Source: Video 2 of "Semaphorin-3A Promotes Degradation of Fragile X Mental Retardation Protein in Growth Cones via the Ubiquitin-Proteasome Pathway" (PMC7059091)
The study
The authors culture embryonic mouse neurons, apply the repulsive guidance cue Semaphorin-3A, and study FMRP in growth cones, using drugs including EHNA, a dynein ATPase inhibitor.

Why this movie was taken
It is a check of the EHNA treatment, paired with an untreated control movie (Video S1). Cortical neuron ball cultures (hanging-drop aggregates that send out axons; species not restated for the cortical cultures, presumably mouse) were loaded with LysoTracker Red (75 nM, 1 h), which labels lysosomes. EHNA (50 µM) was present for the last 10 min of loading and kept in the medium during imaging. No Semaphorin-3A is mentioned for this movie. Single panel: a DIC image for the first 3 s to show the axons, then LysoTracker signal in greyscale (bright = dye). Axons extend from left to right, so retrograde means leftward. Fluorescence was captured every 1 s for 1 min and is shown at 10 frames/s. No clock or scale bar is visible in the frames supplied.

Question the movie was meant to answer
How do LysoTracker-labelled lysosomes behave along axons in the presence of EHNA, in particular in the retrograde direction?

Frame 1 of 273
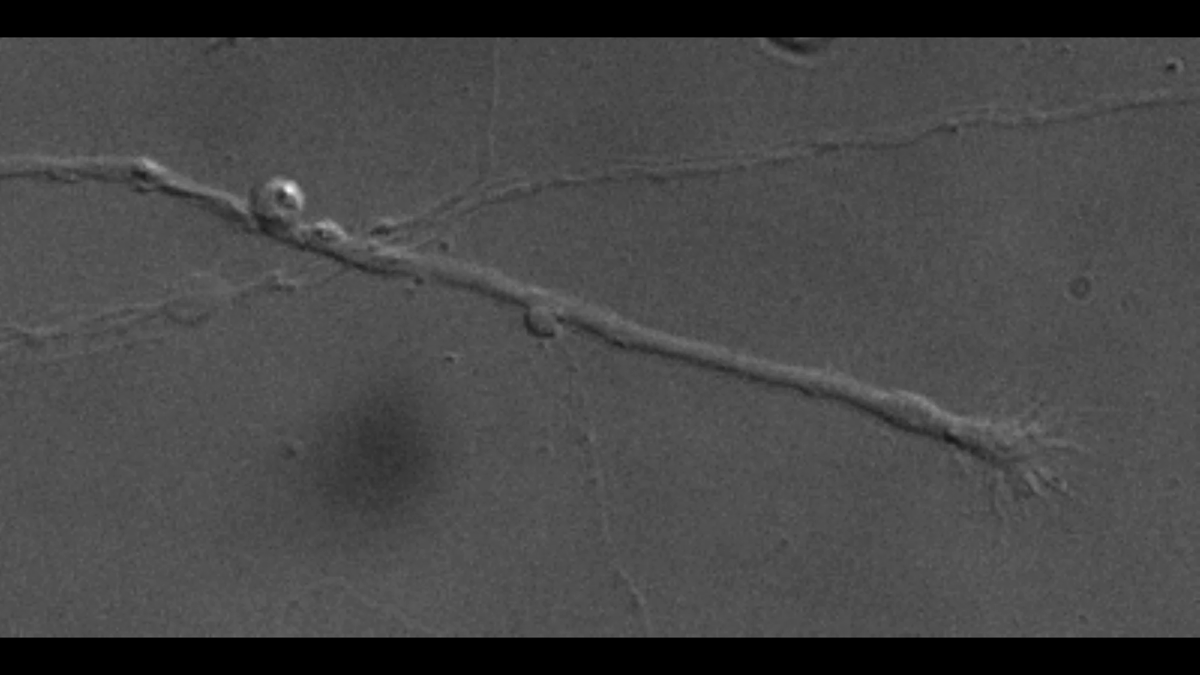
These are cortical axons growing out of a neuron ball. The most prominent is a thick process, probably several bundled axons, that ends in a growth cone with splayed filopodia, the actin-rich tip that senses guidance cues. Thinner neurites cross it or run nearby. In axons generally, microtubules lie with their plus ends toward the growth cone, so kinesins carry cargo outward and cytoplasmic dynein, with dynactin, hauls it back toward the soma. Endosomes formed distally acidify and mature into lysosomes as they travel back, which makes acidic organelles a useful readout of dynein. LysoTracker accumulates in these compartments, and EHNA, which inhibits dynein's ATPase, should weaken their retrograde runs. EHNA also blocks adenosine deaminase and PDE2, so it is not a perfectly specific test.

By this point the axons have been in EHNA for at least the last 10 minutes of loading. The main shaft is continuous and its growth cone still carries filopodia, so the drug has not caused gross collapse. The rounded bodies against the shaft could be varicosities, blebs or attached debris; a single DIC image cannot tell which, or whether they predate the drug. Contrast here comes from refractive-index gradients, so lysosomes and their transport cannot yet be judged.

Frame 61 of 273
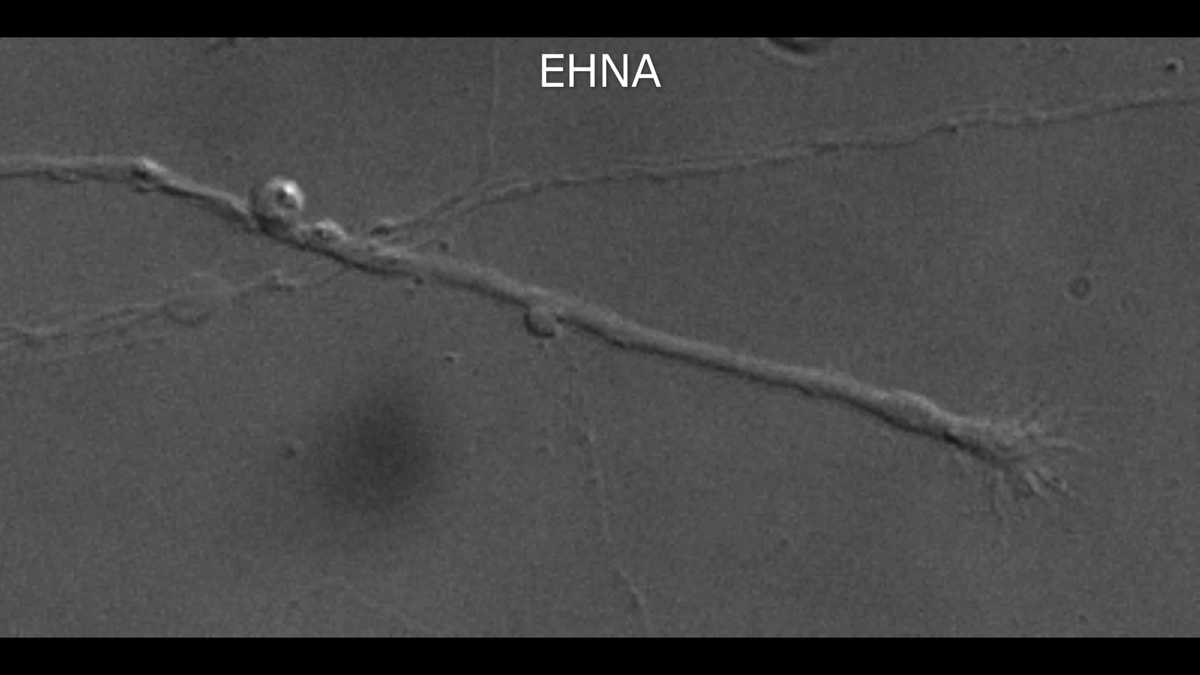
The axons did not visibly change: the shaft, the rounded bodies against it and every growth-cone filopodium keep the same form and position. This says nothing about how active the neurons are, because the opening appears to be one DIC image held on screen. The still filopodia should therefore not be read as actin arrested by EHNA. In living growth cones generally, filopodia extend, sweep and retract over seconds to minutes, and a single snapshot cannot show that.

The added title only confirms that this is the EHNA-treated culture. What the image does provide is a map for the lysosome sequence: the growth cone marks the distal end of the main process, so cargo carried by dynein should run from there back along the shaft toward the neuron ball. Whether EHNA slows those runs remains untested here.

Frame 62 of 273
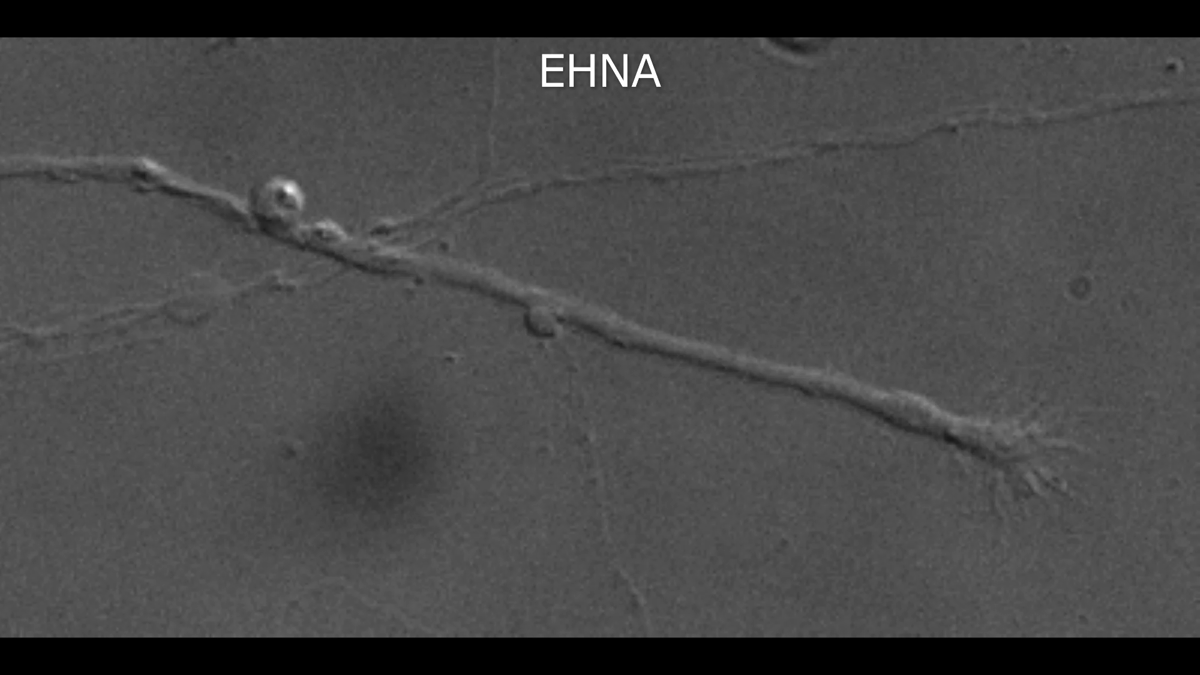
The axons and growth cone did not visibly change: the shaft, the swelling just behind the growth cone, the splayed filopodia and the thin crossing neurites all keep the same form and position. This is still the held DIC snapshot, so the lack of motion carries no information about the neurons' activity or about EHNA's effect on dynein. LysoTracker-labelled organelles are not displayed yet, and whether their retrograde runs persist, slow or stop remains open until the fluorescence sequence begins.

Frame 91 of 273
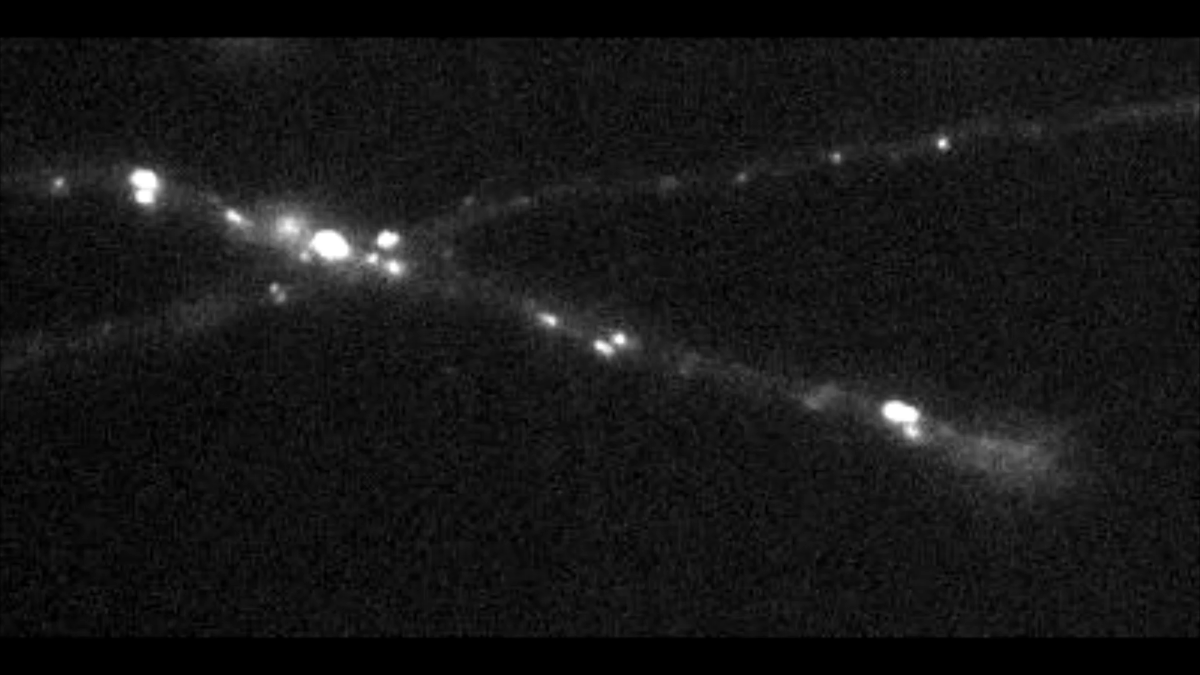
The axons contain acidic organelles, probably mostly lysosomes and late endosomes, spread unevenly along their length. LysoTracker is now displayed, so its appearance is a change of imaging mode, not sudden acidification. Once the slight offset between the DIC and fluorescence images is allowed for, the brightest deposits match the swelling just behind the growth cone, a thickening farther back on the shaft and the smaller body beside the large round one. That favours organelle-filled varicosities over inert debris, although membrane-bound debris or a dying fragment could also take up the dye. The large round body is labelled too: a diffuse haze fills it, with a brighter, blurred spot at its shaft-side edge, so it is probably a bleb or cell fragment bulging out of focus and enclosing acidic material. Smaller puncta lie between these sites and along a crossing neurite, while the growth cone shows mainly diffuse signal.

Retained proton gradients show that the organelles remain acidic in EHNA. Clustering could reflect stalled dynein cargo, but lysosomes also pause in varicosities of untreated axons, and the brightest spots may each be several organelles. This single fluorescence view gives no direction or speed; successive positions must test retrograde transport.

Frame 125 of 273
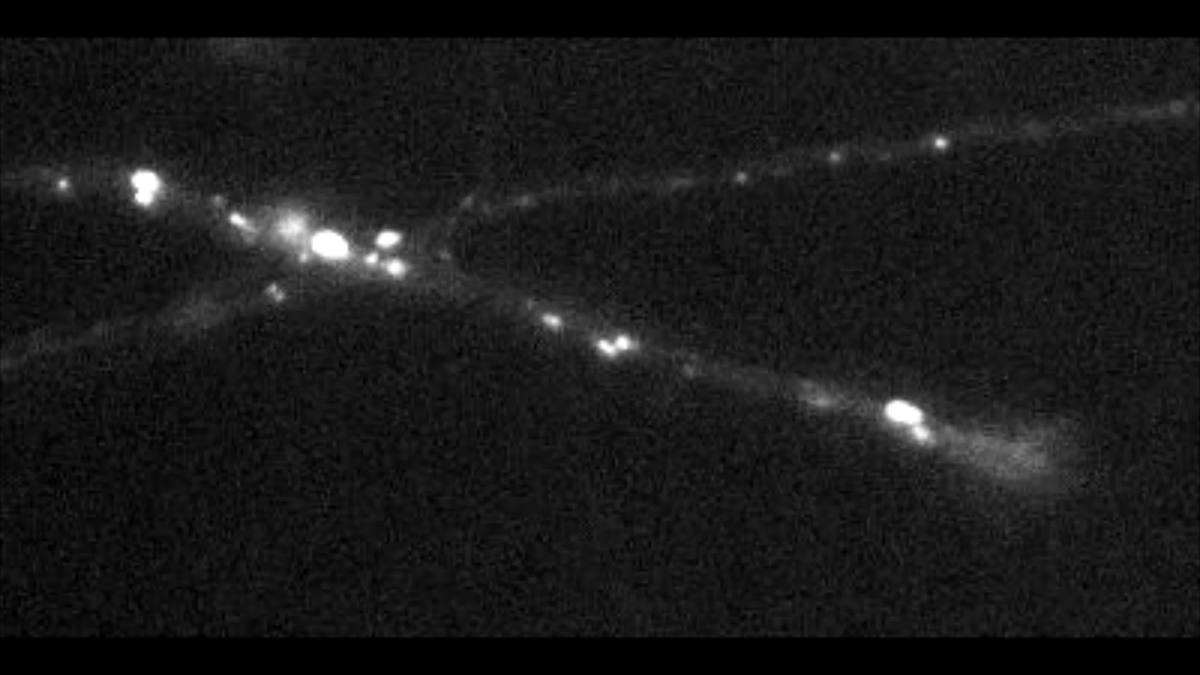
Over about 11 s of real time, the axons hold nearly all their brightly labelled acidic organelles in place. The clusters in the shaft, the pair midway toward the growth cone and the puncta on the crossing neurite keep their order and spacing, and none makes a sustained retrograde run. The clearest movement is a small one the other way: the minor organelle beside the bright deposit behind the growth cone creeps distally and separates slightly from its partner. Some dimmer signal reshapes or fades, but cannot be followed as a directed run.

Dynein-driven organelles generally travel around a micrometre per second, with pauses, so 11 s should be enough to reveal a run. The stalling therefore fits EHNA blocking dynein. However, long outward runs are absent too. Opposing motors often depend on each other, so dynein inhibition could probably arrest both directions, but tethering in varicosities, low ATP or ordinary pausing remain possible. The untreated control must separate these.

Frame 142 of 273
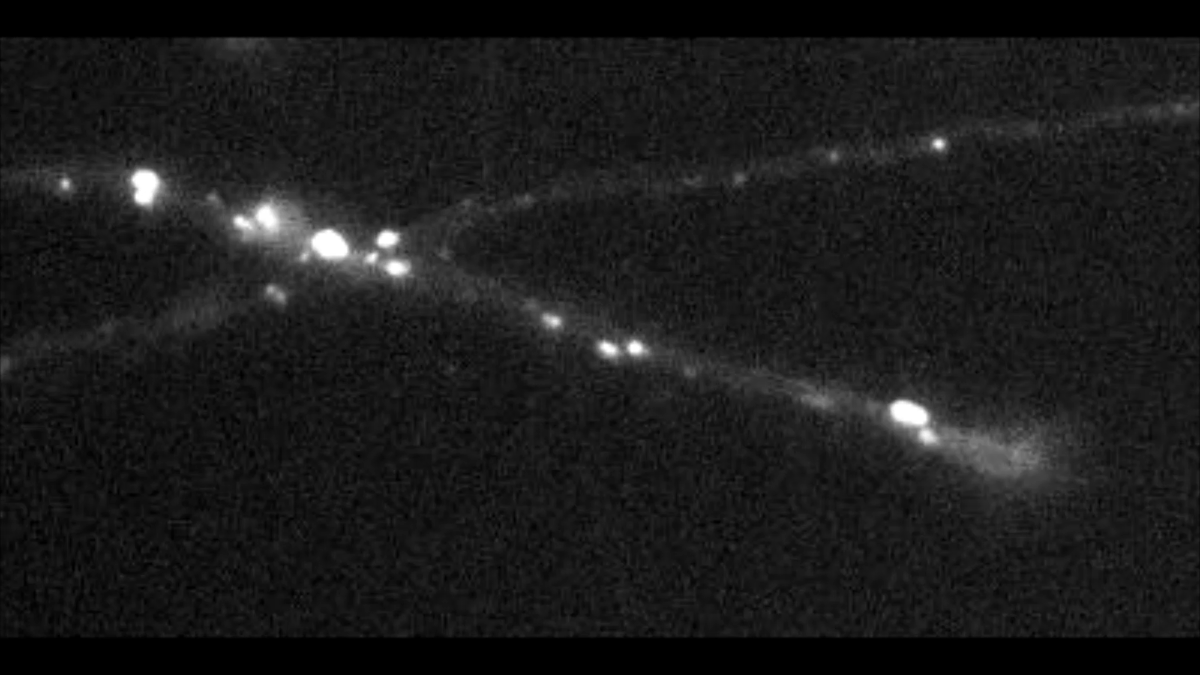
The axons begin to show slow displacements, and the clearest are outward. Over about 6 s, the distal member of the midshaft pair separates from its nearly stationary partner toward the growth cone, and both organelles behind the growth cone creep the same way. A faint organelle between the large varicosity and the midshaft moves distally by nearly two organelle widths, and a dim one on the crossing neurite advances by about one. Neighbouring deposits stay put, so stage drift is not the cause. Weak kinesin pulling or local axon stretch could produce such slow outward shifts.

The most conspicuous backward movement is the blurred acidic spot beside the largest deposit, which shifts toward the neuron ball by roughly its own width, mostly in the second half, and sharpens. It lies within the outline of the large round body, however, and moves sideways off the shaft as well as backward. It is therefore probably an organelle or compartment drifting inside that body, with some change in depth, and is poor evidence for dynein activity on axonal microtubules; its brightening need not mean acidification. Within the shaft itself, most cargo remains parked, which still fits dynein inhibition, but the axons are sluggish rather than frozen.

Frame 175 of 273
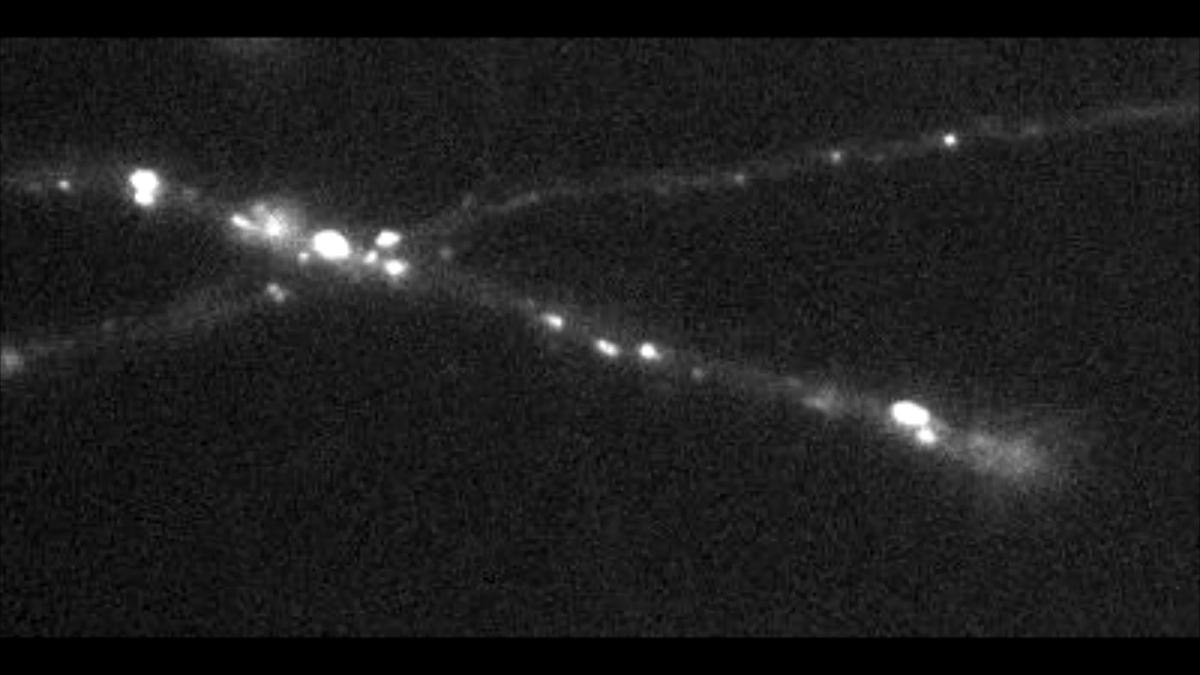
A slow retrograde run now starts in the shaft, so backward transport persists in EHNA. A dim organelle that had waited between the two proximal thickenings leaves its site and moves steadily toward the neuron ball, covering about two and a half organelle widths over 11 s, roughly a quarter of a width per second. Near the rearmost part of the shaft, a second faint organelle leaves the side of an isolated bright punctum and heads the same way. Steady, one-way travel past stationary neighbours favours motor transport, probably residual dynein activity, over stage drift, though no signal here reports the motor.

Among the brighter organelles, movement is mostly outward. The distal member of the midshaft pair creeps farther from its partner, and a faint organelle ahead of it shifts the same way. The brightest punctum on the crossing neurite also advances by about its own width while its neighbours hold, and an organelle edges into view along the lower neurite, moving away from the neuron ball side. This probably reflects weak or intermittent kinesin pulling, perhaps less opposed by inhibited dynein, though local axon deformation could contribute. The blurred spot in the large round body wavers back and forth without leaving it. Both directions are slow, which fits partial inhibition but does not show that EHNA caused it.

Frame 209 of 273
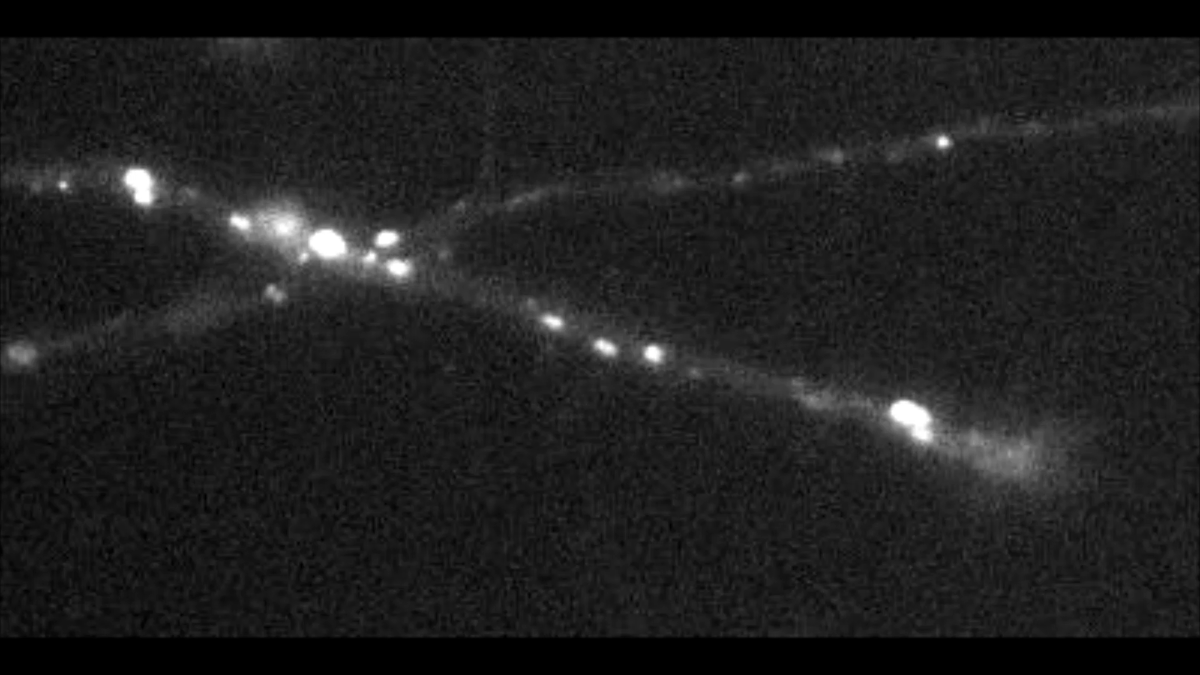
The axons now shuttle small organelles in both directions, and retrograde runs are short and reversible. Over about 11 s, the dim organelle in the proximal shaft continues toward the neuron ball by about one more width, then turns and moves back out. The faint organelle at the rear of the shaft does the same, running back a little farther before returning toward the punctum it left. A dim organelle on the crossing neurite drifts backward more steadily, by about two widths, while the brighter puncta ahead of it hold.

The brightest organelle on the crossing neurite edges distally, then steps back by about its own width and slows, undoing its earlier advance. Late on, one member of the doublet farthest back on the shaft leans toward the ball while its partner holds, and the minor organelle behind the growth cone draws closer to its neighbour. Meanwhile, the organelle on the lower neurite creeps steadily distally, and the outer one of the midshaft pair makes another small outward step.

Opposite shifts beside stationary cargo argue against stage drift and fit weak, poorly sustained motor pulling, perhaps against tethers. The backward movements could reflect residual dynein activity, with elastic recoil possible for the shortest steps. Retrograde movement is therefore slow and interrupted here rather than absent; whether EHNA is the reason needs the control.

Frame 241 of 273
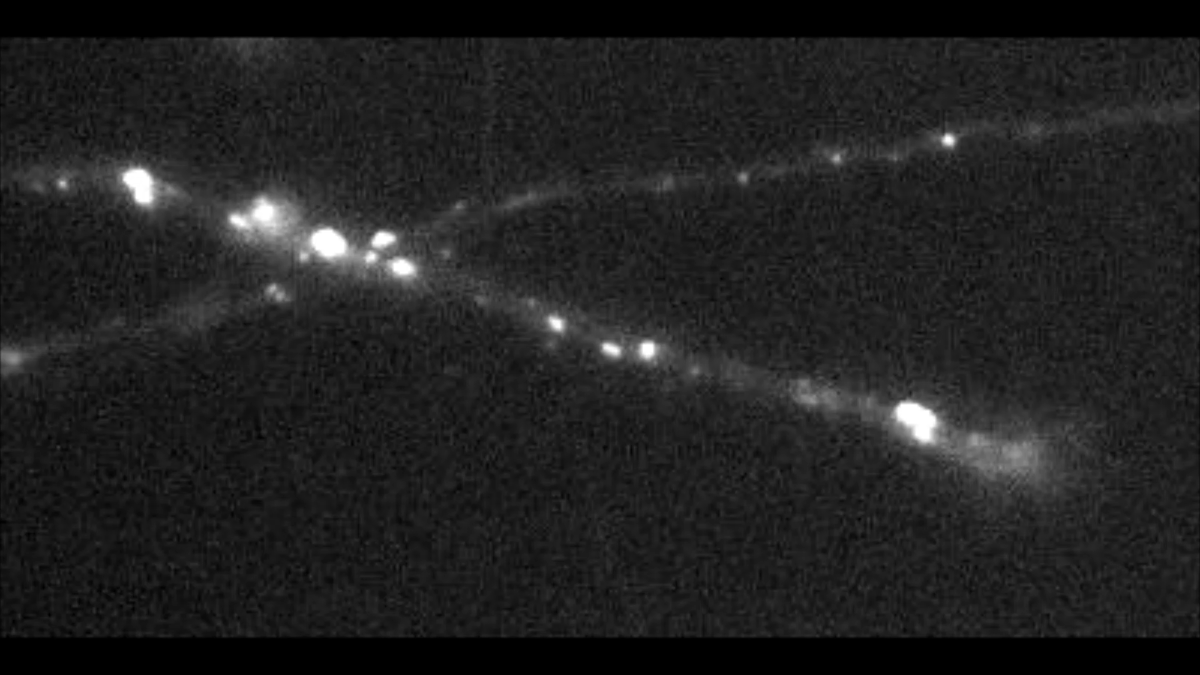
The axon makes its quickest retrograde run so far: the dim organelle in the proximal shaft, after edging distally for a few seconds, reverses and travels toward the neuron ball by about two and a half organelle widths in roughly 6 s, closing on the rearmost doublet. It goes faster than in its first run and passes stationary shaft, so motor transport, probably by remaining dynein activity, is more likely than recoil. On the crossing neurite the dim organelle also keeps drifting back, by about one width.

The brighter cargo only shuffles. The organelle on the lower neurite reverses its distal creep and drifts back. The outer midshaft organelle steps back early, then holds, while its partner edges distally, closing their gap. The deposits behind the growth cone also creep distally. Opposite movements along one shaft rule out stage drift alone and probably reflect weak opposing motors, tether recoil or local axon deformation. In the last 2 s or so, the blurred spot in the large round body jumps about its own width toward the ball and sharpens, returning to a place it visited before. That is back-and-forth movement within a confined, bulging compartment, not an axonal run.

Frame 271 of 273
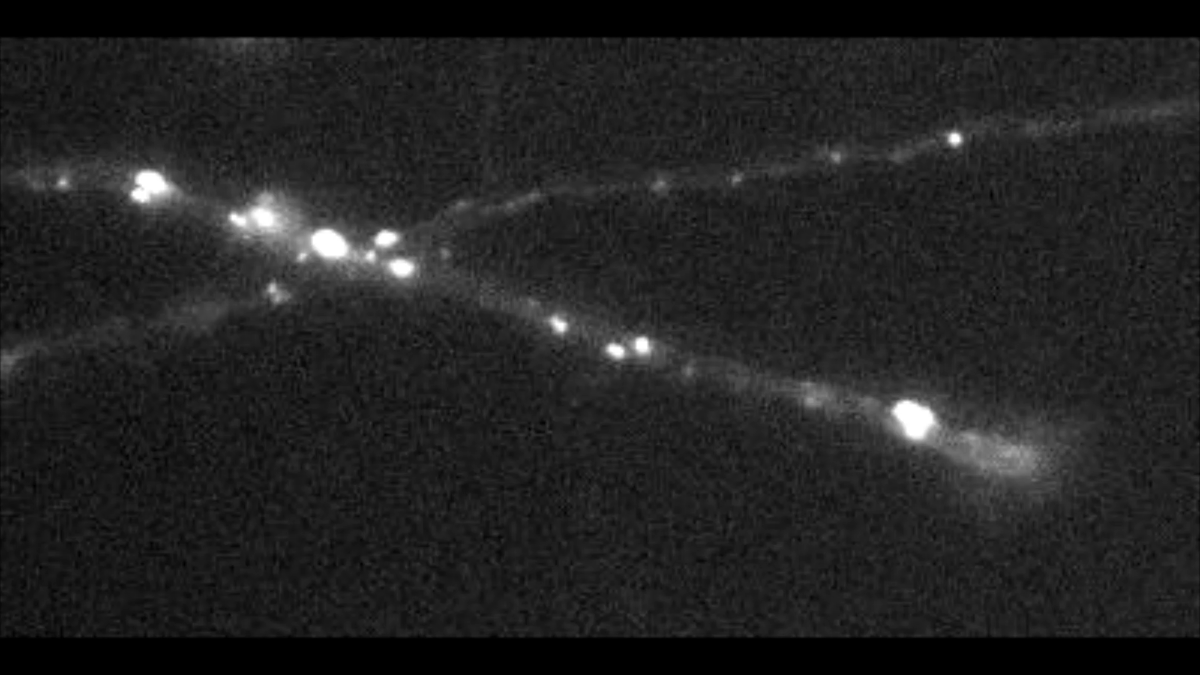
The dim retrograde organelle completes its approach: it reaches the rearmost doublet about 3 s into this interval and can no longer be told apart from it, so whether it stops, docks or passes through is unknown. Across its two backward runs it has covered about six organelle widths net in the minute, the farthest clear retrograde travel here.

Elsewhere the axons continue local, bidirectional shuffling to the end. Over about 10 s, the upper member of the doublet slides distally, reversing its earlier lean toward the ball, while the lower one slips slightly back, so the two are separately mobile organelles held close together; the newly arrived organelle adds to the shape change. The midshaft pair keeps closing its gap from both sides. On the crossing neurite the brightest organelle edges distally while the dim one far behind it slips back a little more and those between mostly hold. The minor organelle behind the growth cone draws back against its neighbour, and the lower neurite's organelle drifts back to the edge of view, dimming.

Short reversals fit weak motor pulling on tethered or crowded cargo, with recoil or axon deformation also possible. They are expected if EHNA inhibits dynein incompletely, but this axon alone cannot show what its transport was before the drug.

